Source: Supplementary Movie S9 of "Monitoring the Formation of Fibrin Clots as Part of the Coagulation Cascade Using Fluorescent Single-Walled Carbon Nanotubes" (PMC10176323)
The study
The authors use single-walled carbon nanotubes that fluoresce in the near-infrared, coated with DPPE–PEG, which binds the blood protein fibrinogen. They test whether the nanotubes can report on fibrin clotting, the process in which the enzyme thrombin converts fibrinogen to fibrin.

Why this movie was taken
It is one of a series with different fibrinogen and thrombin concentrations, in buffer or serum. There are no cells. A 20 µl drop of nanotubes (1 mg/l) with 0.2 mg/ml fibrinogen in 10% fetal bovine serum sits on a microscope slide; 10 µl of thrombin (final 13 µg/ml) is added by hand a few seconds into filming, exact moment not stated. Single greyscale panel: near-infrared nanotube fluorescence (730 nm excitation, emission above 900 nm, 100× objective). Frames were taken every 200 ms (150 ms exposure); the printed clock runs from 0 to 599 s. Scale bar 10 µm.

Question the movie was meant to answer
Does the movement of individual nanotubes change over time after thrombin is added, and if so, how and when?

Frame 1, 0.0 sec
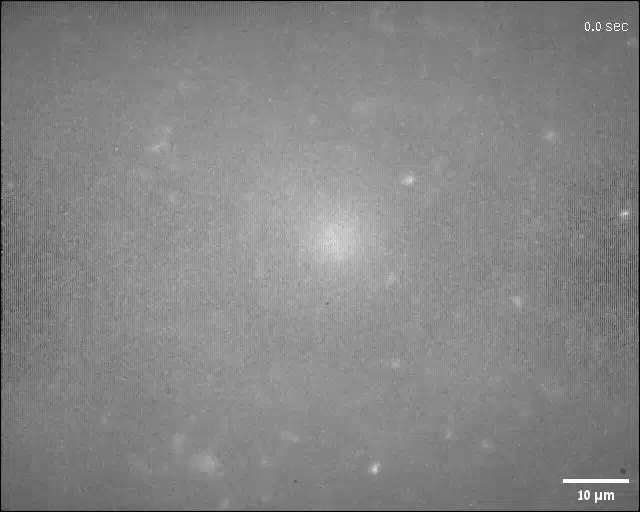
The drop holds soluble fibrinogen, diluted serum proteins and nanotubes whose DPPE–PEG coat binds fibrinogen. Fibrinogen stays in solution until thrombin clips off its fibrinopeptides. That exposes knobs that fit into pockets on neighbouring molecules, so fibrin monomers join into half-staggered protofibrils, which bundle and branch into a gel. Here fibrinogen is about a tenth of its usual plasma level, so any network would probably be sparse. Serum may also matter: its antithrombin can inhibit thrombin, and its other proteins may compete for the nanotube surface.

Only the nanotubes fluoresce, so fibrin itself will be invisible and must be inferred from how they move. Tubes in liquid should diffuse or drift with flow; tubes bound to fibrin or caught in its mesh should slow, then jiggle in place.

By the stated protocol, thrombin has not yet been added, so the system should be unclotted. The scattered nanotubes fit that: a few compact spots lie near the focal plane, while fainter, blurred ones probably sit above or below it, dispersed through the liquid. Some larger patches could be small clusters. The broad central glow is probably uneven illumination or out-of-focus signal, not clot. One frame cannot show mobility, so free diffusion is still only the expectation.

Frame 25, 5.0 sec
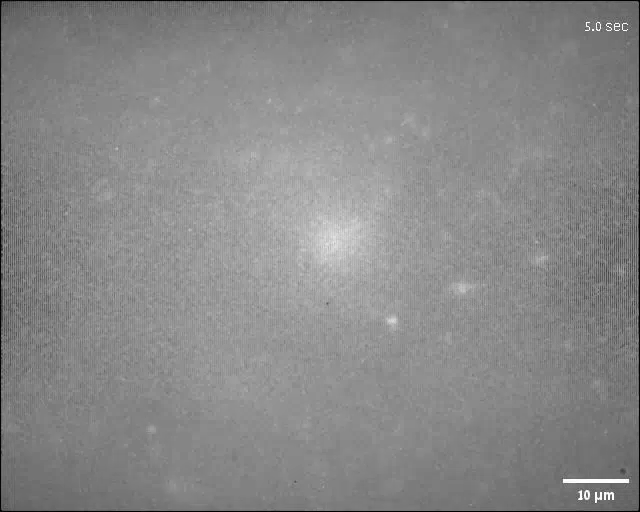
The nanotubes are moving freely in a drop that still behaves as a liquid, which supports the earlier expectation of an unclotted state. Nearly every tube in focus at the start has been replaced within five seconds, and the pattern already changes substantially from one second to the next. Tubes sharpen, blur and vanish, as expected if thermal motion carries them through the thin focal plane. For tubes around a micrometre long, diffusion of a few micrometres per second would be enough. A few spots are elongated in differing directions, probably from movement during the exposure or tube orientation, and they give no clear sign of one shared flow, though weak drift cannot be excluded.

No tube is clearly held in place, so there is no sign of a fibrin mesh. Nor does an abrupt surge mark thrombin's arrival, so its timing remains unknown. The central glow stays fixed while the tubes turn over, supporting uneven illumination rather than clot. The drop in sharp spots is probably ordinary turnover.

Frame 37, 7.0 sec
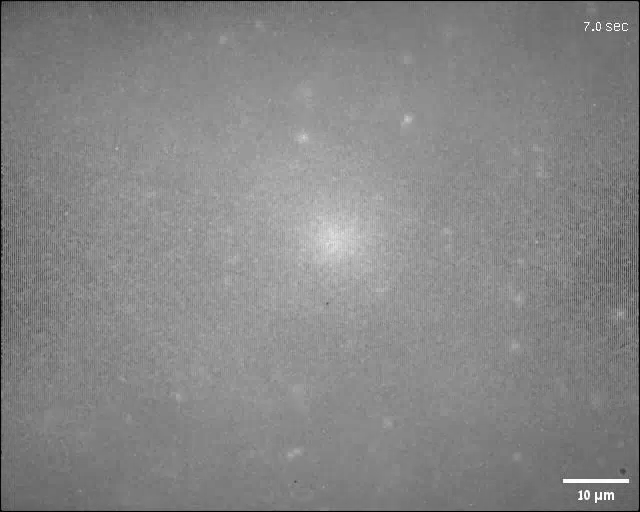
The drop still behaves as a liquid, with no sign of fibrin holding the nanotubes. The bright tubes seen at 5 s are gone from their places a second later, and the set in focus turns over again by 7 s. Sharp tubes are about as numerous as before or slightly more so, which supports reading the earlier drop as chance exchange through the focal plane. Only a few tiny specks stay put, and these are probably camera defects rather than trapped tubes.

The tubes show no shared streaking or sudden sweep, so thrombin's arrival is still not evident, although images a second apart could miss a brief flow. Free movement does not prove that thrombin is absent: it must first mix in, cleave fibrinogen and build protofibrils, and short fibrin oligomers would probably slow the tubes little until they link into a network. Antithrombin in the serum could lengthen that delay.

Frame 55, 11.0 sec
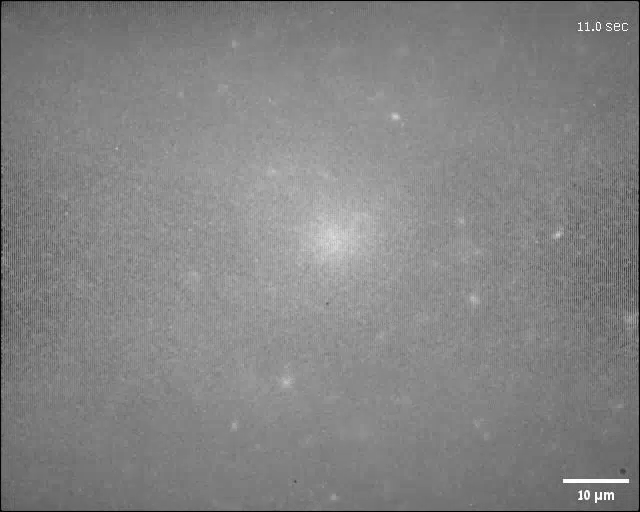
The drop is still mostly fluid, but a few nanotubes may now be moving less far from one second to the next. Between 7 and 9 s the set in focus turns over as before. From 9 to 11 s, however, one tube far to the side of the glow stays within about a micrometre while its brightness and orientation change. Between 10 and 11 s two others, one above the glow and one below it, also reappear close to their earlier positions. Elsewhere tubes still come and go.

This could be the first sign of slowing, perhaps because thrombin has arrived and fibrin oligomers are starting to hinder some tubes locally. The evidence is weak: a larger, slower cluster, loose contact with the glass, fading flow or chance replacement would look similar at this spacing. The tubes' continued exchange argues against a network spanning the field, and the moment of thrombin addition remains unseen. Persistence across many more tubes would support gelation.

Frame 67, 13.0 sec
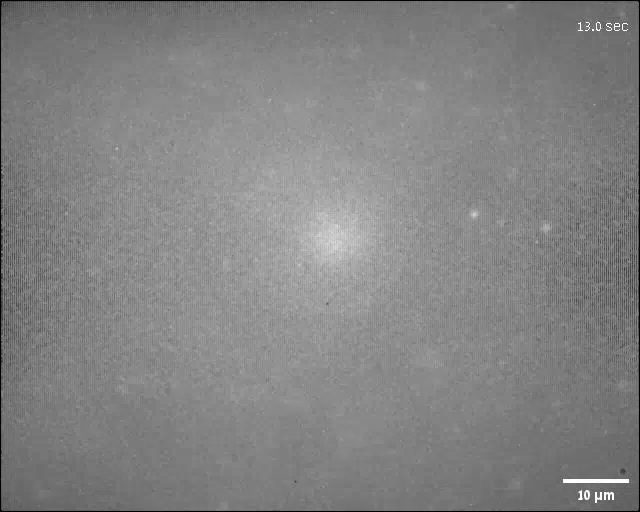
The nanotubes are still diffusing in liquid, and the hint of trapping at 11 s is now weaker. The tube far to the side of the glow, which had stayed within about a micrometre, barely moves by 12 s, but by 13 s the nearest matching spot is about 2 µm nearer the glow. A neighbour between it and the glow does much the same, with a small step and then one of nearly 2 µm away from the glow. If these are the same tubes, small and large steps in unlike directions suit random thermal motion of long tubes or small clusters. They suit fibrin anchorage or one shared flow less well.

Elsewhere the exchange continues, and only these two tubes are clearly sharp at 13 s. That thinning is probably chance turnover among few tubes, though a focus shift or dilution by the added thrombin could also contribute. Thrombin may already be cleaving fibrinogen unseen, but nothing here shows a mesh or marks its arrival.

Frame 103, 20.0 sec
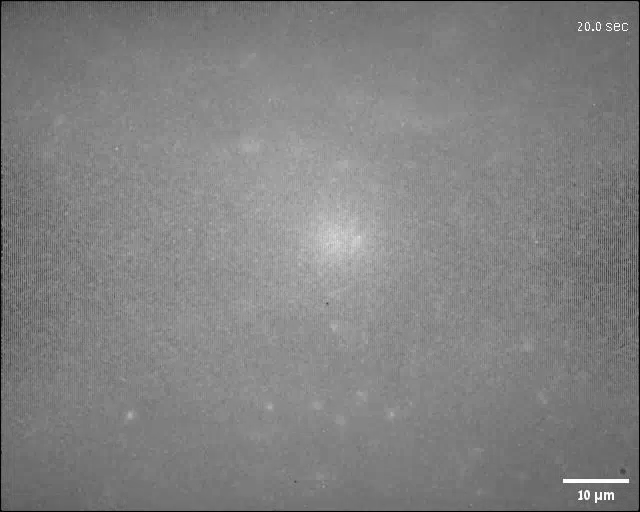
The drop still behaves mainly as a liquid, although a few nanotubes may be becoming easier to follow. The two sharp tubes of 13 s are lost from focus by 14 s, which argues against fibrin having held them, and the exchange remains rapid through 16 to 18 s.

Within the glow, what may be one tube can be traced from about 16 s to now, usually moving about 2 µm each second in changing directions. That corresponds to roughly 1 µm²/s, plausible for free thermal motion of tubes about a micrometre long. Between 19 and 20 s, a tube just below the glow and another far off to one side reappear within about a micrometre, while the brightest tube of 19 s may have moved about 2 µm and dimmed.

Early fibrin oligomers could be adding drag, but more tubes are now in focus, making chance matches likelier. The sparse spots at 13 s were therefore probably chance turnover rather than lasting dilution. Neither thrombin's arrival nor a connected mesh is evident.

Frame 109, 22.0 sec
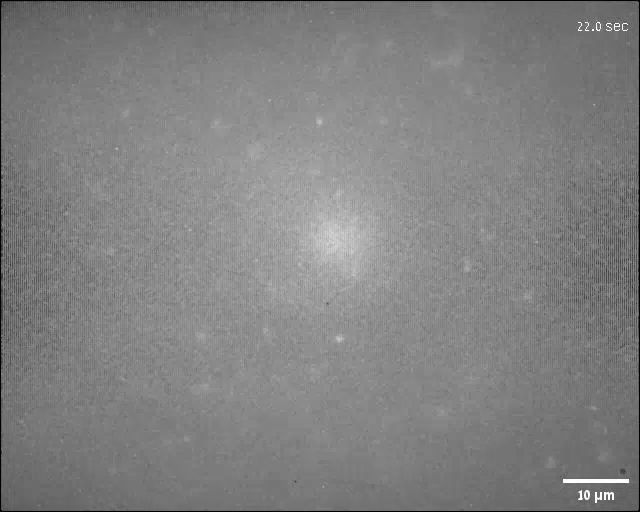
The drop still behaves as a liquid, and the few tubes that seemed easier to follow at 20 s were not being held. Of the half-dozen tubes in focus well below the glow, all but perhaps one are gone by 21 s, and the two that had moved little from 19 to 20 s have also disappeared from their places. A tube reappears close to one of those places at 22 s, just below the glow, but with none seen there at 21 s it may be a newcomer.

One object above and to the side of the glow stays within about a micrometre through all three seconds, blurred, then sharp and bright, then blurred again. Its focus changes suggest it is still moving vertically, so it is probably a larger, slower cluster rather than one fixed in fibrin, although local hindrance is possible. Thrombin's arrival remains undetected, and short, invisible fibrin oligomers cannot be excluded.

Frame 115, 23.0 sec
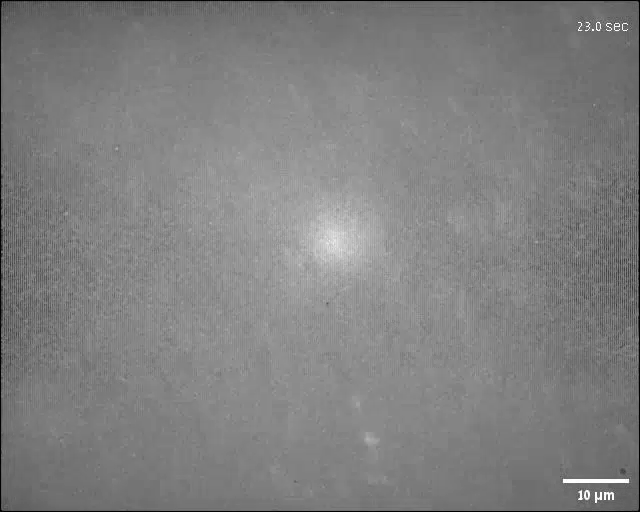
The liquid has probably been set moving abruptly, making this the best candidate so far for thrombin's arrival. Within one second, almost every nanotube in focus at 22 s has gone, including the bright ones above and below the glow. This is a more complete loss than the earlier turnover. What remains is mostly faint, drawn-out smears, several of them elongated in a similar steep direction, plus two blurred patches well below the glow. Tubes carried several micrometres during a 150 ms exposure would spread their light this way, so shared flow fits better than independent diffusion.

Adding 10 µl to a 20 µl drop would stir it and dilute the tubes by a third. That dilution alone could not empty the field, but flow blur or a focus shift from the disturbance could. The loss should not be read as clotting: fibrin would hold tubes in place. If thrombin has entered, fibrinogen cleavage may now be starting, but these frames do not show it.

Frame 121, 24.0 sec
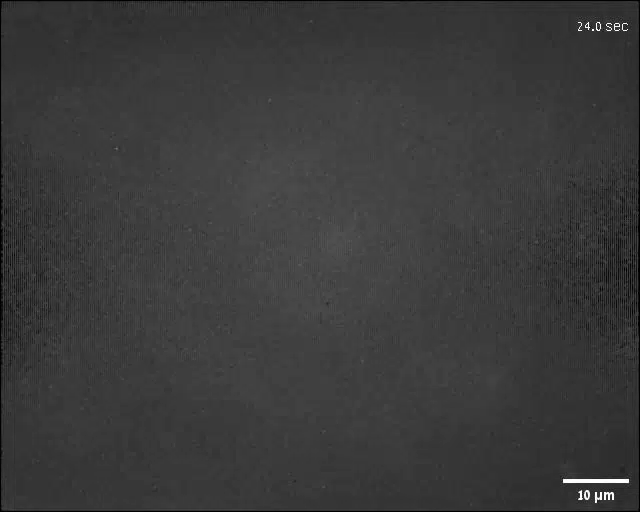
The drop is most likely receiving the thrombin solution now, so 23–24 s remains the best candidate for its arrival, but no nanotube can be followed to show how the liquid responds. Within a second the whole field loses more than half its brightness, the central glow nearly vanishes, and both the smears and the two blurred patches of 23 s are gone.

A loss this fast and uniform is not clotting: fibrin would hold tubes in place while they kept shining. Mixing evenly, the added 10 µl would dilute the tubes by only a third. Unmixed, it could push nanotube-rich liquid aside, taking the sharp tubes and the out-of-focus ones that feed the diffuse light. Other movies in this series darken just as abruptly at about the same time while individual tubes still shine, which makes blocked excitation unlikely and favours a repeatable effect of the addition. A displaced focus or drop could still contribute.

If thrombin is in, it is probably beginning to cleave fibrinogen wherever the liquids meet, but mobility must be judged once tubes return.

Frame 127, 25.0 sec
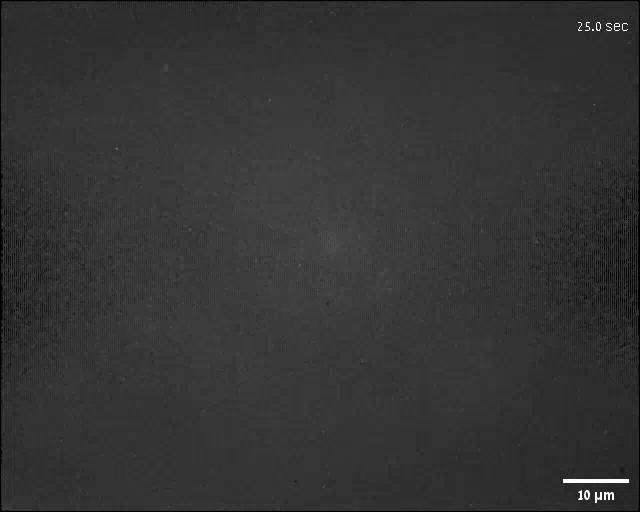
The drop's response to thrombin still cannot be read, because almost no nanotubes have returned since the signal was lost by 24 s. The field dims slightly further. The one possible tube is a faint, small spot well above and to the side of the former glow, absent a second earlier. If it is a real tube, some fluorescence is still being excited and collected, but a single appearance says nothing about its mobility.

Flow that only smeared the tubes would leave their total light unchanged. Replacement of this liquid by added thrombin solution, which contains no nanotubes, would remove it, so a lasting loss fits displacement during the hand addition; a shift of focus or drop could add to it. The specks that stay put through the darkness support the earlier reading that they are camera defects, not tubes held in fibrin.

If thrombin is in, it is probably spreading through the drop and beginning to cleave fibrinogen, but that is inferred from the protocol, and nothing here shows gelation.

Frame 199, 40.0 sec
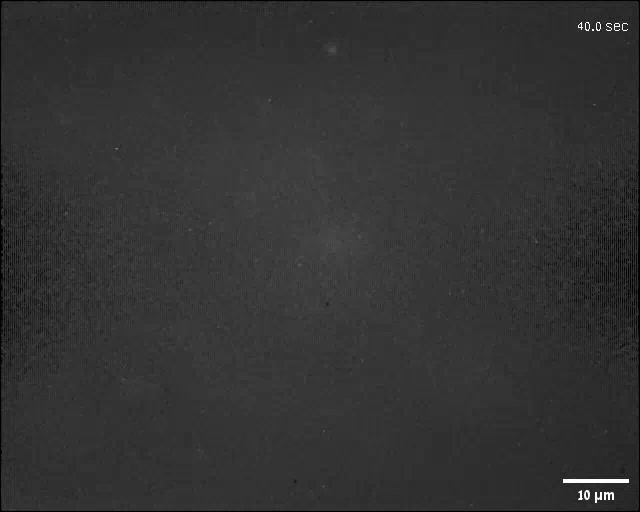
The liquid in view is probably thrombin-rich and poor in nanotubes, and the few tubes that have entered it are moving freely. Roughly a tenth as many tubes are in focus as before 23 s. One, below and to the side of the former glow, is blurred at 28 s, sharp and bright about 2–3 µm away at 30 s, and then lost. The brightest, above the glow, can be followed from 33 to 38 s as it travels about 10 µm, with steps shrinking from about 3 to 1 µm per second. Fibrin is not holding these tubes.

That bright tube keeps nearly the same direction, so fading flow from the addition may carry it on top of its thermal motion. Tubes tracked here would therefore tend to look more mobile than before.

Bright tubes show that excitation is intact. Before mixing, added thrombin solution can displace nanotube liquid almost completely, which would also remove the out-of-focus tubes that probably fed the central glow; a displaced focus remains possible.

Fibrinogen would be displaced too, so clotting may await mixing here while starting where the liquids meet, out of view.

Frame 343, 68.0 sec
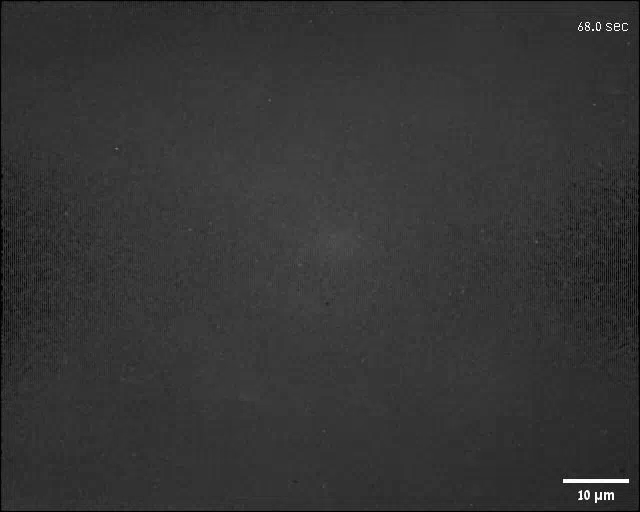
The liquid in view remains nanotube-poor, and the few tubes passing through still move freely, with no sign of fibrin holding them. The blurred tube above the glow at 40 s appears to wander about 5 µm by 44 s. Another, below the glow from about 46 to 54 s, takes steps of roughly 1–4 µm in changing directions before it is lost. A few more come and go, and by 59–60 s almost none is in focus. Bright spots rarely stay at one place for even a second, as before thrombin's probable arrival, so nothing resembling arrest has begun here. Slow residual drift could still add to some steps.

The lasting emptiness suggests incomplete mixing, or a displaced focus. By diffusion alone, tubes moving at a few µm²/s would need tens of minutes to cross 100 µm, whereas thrombin would need about a minute. Thrombin could therefore already be clotting tube-rich liquid elsewhere, possibly retaining tubes there, but that is unseen.

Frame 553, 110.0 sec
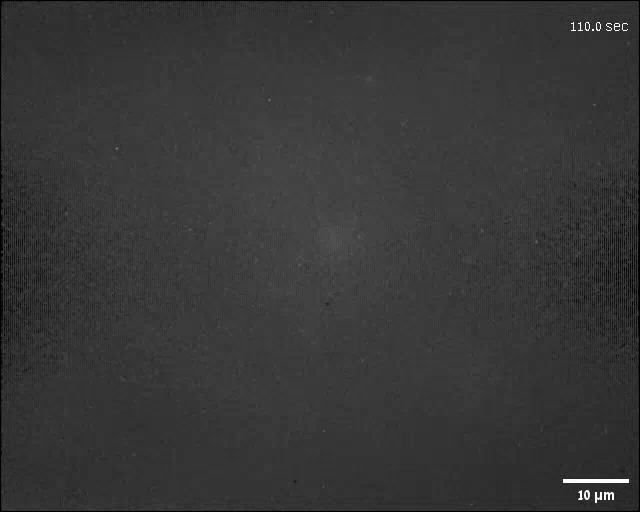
The liquid in view still lets nanotubes move freely, about a minute and a half after thrombin's probable arrival. The tubes seen far to the side of the glow and above it between 84 and 104 s look like one slow object only if viewed several seconds apart. Second by second, a tube near that place stays within about 1 µm from 96 to 98 s and is then lost, while another enters from the field edge at about 99–100 s, covers roughly 3–4 µm a second, and is the one seen at 103 s. It in turn is gone within about a second of 104 s. Short pauses among larger steps suit random thermal motion better than anchorage.

At 13 µg/ml, thrombin usually polymerises well-mixed fibrinogen within seconds to a minute or so. Another movie of this series, just as poor in tubes after the addition, has about half its visible tubes fixed in place by this time, so scarcity alone would not hide arrest. Continued movement therefore suggests that little tube-binding fibrin has formed here, probably because mixing is incomplete, although serum antithrombin or a mesh too sparse to hold tubes remains possible.

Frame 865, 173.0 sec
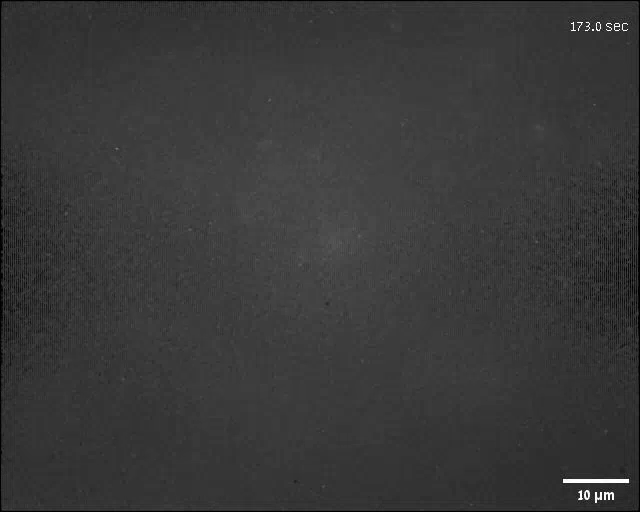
The few nanotubes reaching this part of the drop are still not held, about two and a half minutes after thrombin's probable arrival. A handful of mostly blurred tubes is in focus at any moment, with a brief excess near 162 s that does not last. Only about one spot in ten is found at the same place a second later and almost none five seconds later, so no tube is anchored. Those that can be paired across a second usually move 2–4 µm, at least as far as before the addition, which also argues against a several-fold slowing.

The continuing scarcity is informative. Fibrinogen, far smaller than a tube, should diffuse roughly 80 µm in this time, so it could reach nearby liquid well before the tubes do. If it meets thrombin first, it may polymerise at the boundary and keep fibrin and bound tubes there. That is a guess; a displaced focus would also leave the view empty, and no gelation is visible.

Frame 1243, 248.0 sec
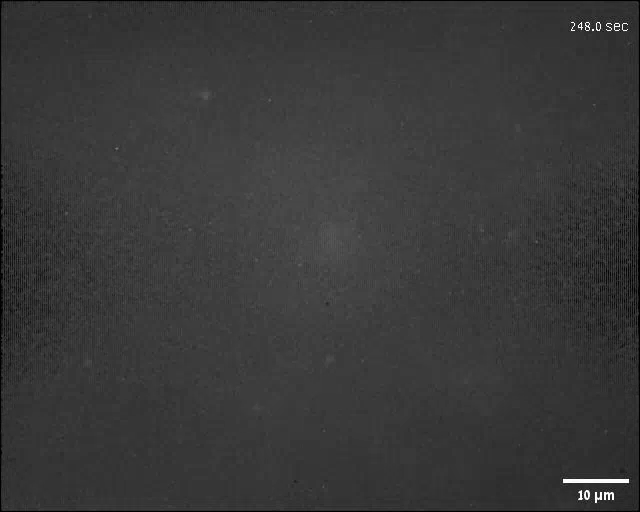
The liquid in view remains fluid, and no nanotube is held. About four tubes are in focus on average, slightly more than in the first minute after the addition. Near 242–248 s the number rises to about seven or eight, but so brief an excess among so few tubes may be chance rather than steady mixing. The slight gain since the first minute could mean that a little tube-rich liquid is arriving.

Spots lose their places within a second or two, and the steps that can be matched are still typically 2–3 µm per second. That corresponds to a few µm²/s, no slower than before thrombin's probable arrival, although it may be easing from the larger steps of the first two minutes as stirring dies away.

Antithrombin alone seems a weak explanation: without heparin, in diluted serum, it would probably take minutes to inhibit this much thrombin, whereas fibrinogen cleavage needs seconds. Locally scarce fibrinogen, or fibrin too sparse to retain tubes, fits better.

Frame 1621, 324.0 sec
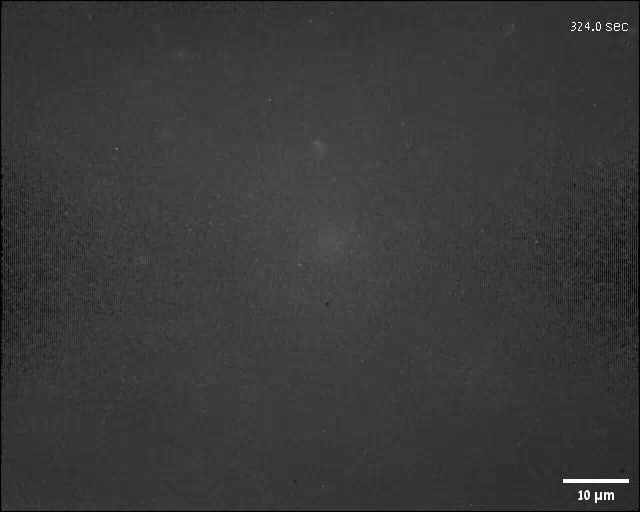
One nanotube now appears to be held, about four and a half minutes after thrombin's probable arrival, while the rest of the liquid in view stays mobile. From about 294 s a compact spot well above the glow and to one side, near the field edge, is found at nearly every second. It jiggles by about a micrometre around one place and brightens and fades as if bobbing through focus. A free tube at about 2 µm²/s would spread some 15 µm over these 30 s, and would usually leave the focal plane within seconds. Such confinement fits a tube on a flexible tether or in a small pocket, perhaps a fibrin strand. A loose contact with the glass would look similar.

No other tube does this. A fairly bright one above the glow at 261 s and the blurred one there at 324 s are passing visitors, and spots elsewhere still lose their places within a second or two. A connected mesh across the field would hold many tubes, so any fibrin here is probably sparse or local.

Tube number has not risen steadily. Over minutes, evaporation and density differences usually help stir a drop, so simple incomplete mixing is becoming harder to sustain; fibrin retaining tubes elsewhere, or a displaced focus, could explain the lasting scarcity.

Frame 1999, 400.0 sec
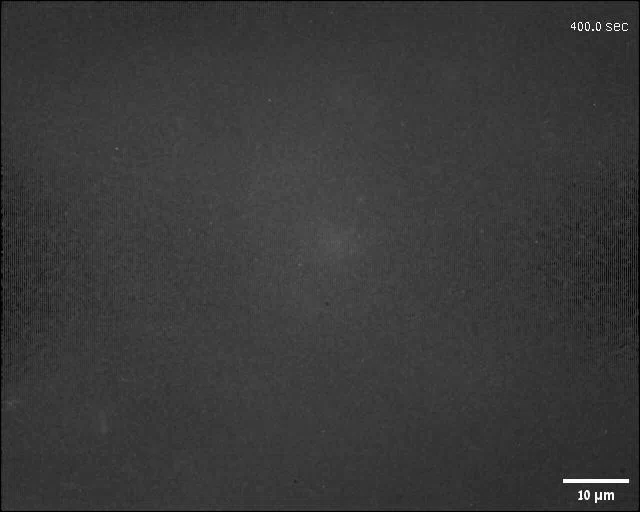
The held nanotube stays in place until about 362 s, giving over a minute of confinement, then leaves the focal plane or comes loose. In the minute after 296 s it is found in 52 of 60 seconds, shifting slowly by about 2 µm while jiggling by less than a micrometre. Its mean squared displacement grows only from about 0.4 µm² at 1 s to 2.4 µm² at 40 s, where free diffusion at about 2 µm²/s would give around 300 µm². A freely floating cluster that slow would have to be micrometres across, but this spot is compact, so a tether or small pocket fits better. Fibrin is the obvious candidate, though contact with the glass is not excluded.

Everything else remains mobile. The blurred tube above the glow at 324 s does not persist, and the half-dozen or so tubes at 374 s have mostly left by 387 s. A connected fibrin mesh that bound tubes should have kept some of that group in place. Their one-second steps still fit about 2 µm²/s, so trapping here is a rare, local event rather than gelation of the field.

Refocusing within uniform liquid would not thin the tubes, so it explains their scarcity only if the plane lies near the drop's edge or the glass. Retention in fibrin elsewhere remains a guess.

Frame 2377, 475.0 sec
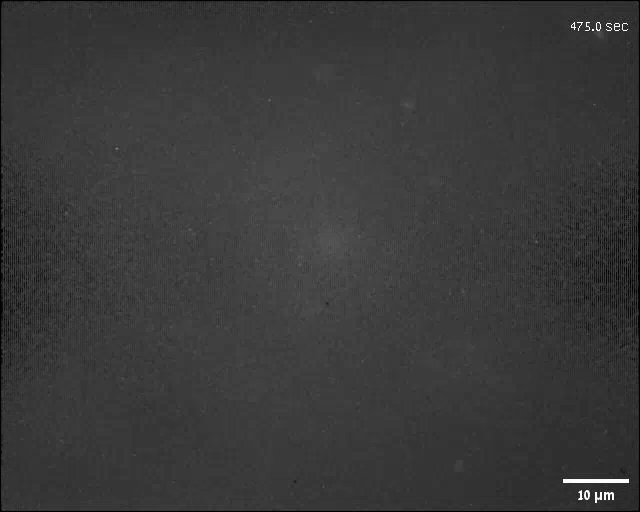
The liquid in view is back to holding no nanotube for long, about seven and a half minutes after thrombin's probable arrival. The tube that was held until about 362 s is no longer seen steadily at its place, and no other place keeps a tube for more than a few scattered seconds. The tubes passing through, two or three at some moments and about eight at 450 s, still move typically 2–3 µm each second. That is about 2 µm²/s, close to the value before thrombin and somewhat below that of the first two minutes after it. The early excess probably owed something to stirring, so the difference need not mean fibrin is forming.

Carbon nanotubes barely photobleach, so fading is an unlikely cause of the lasting scarcity. Continued passage does not strictly rule out fibrin: at this low fibrinogen level, strands could be few and pores wide, and serum proteins on the tubes' coat could weaken their binding. In earlier work, fibrinogen dimmed these tubes much less in 10% serum than in buffer, which the authors attributed to serum components interfering [PMC4729864]. A few strands that occasionally catch a tube would fit what has been seen, but that remains a guess.

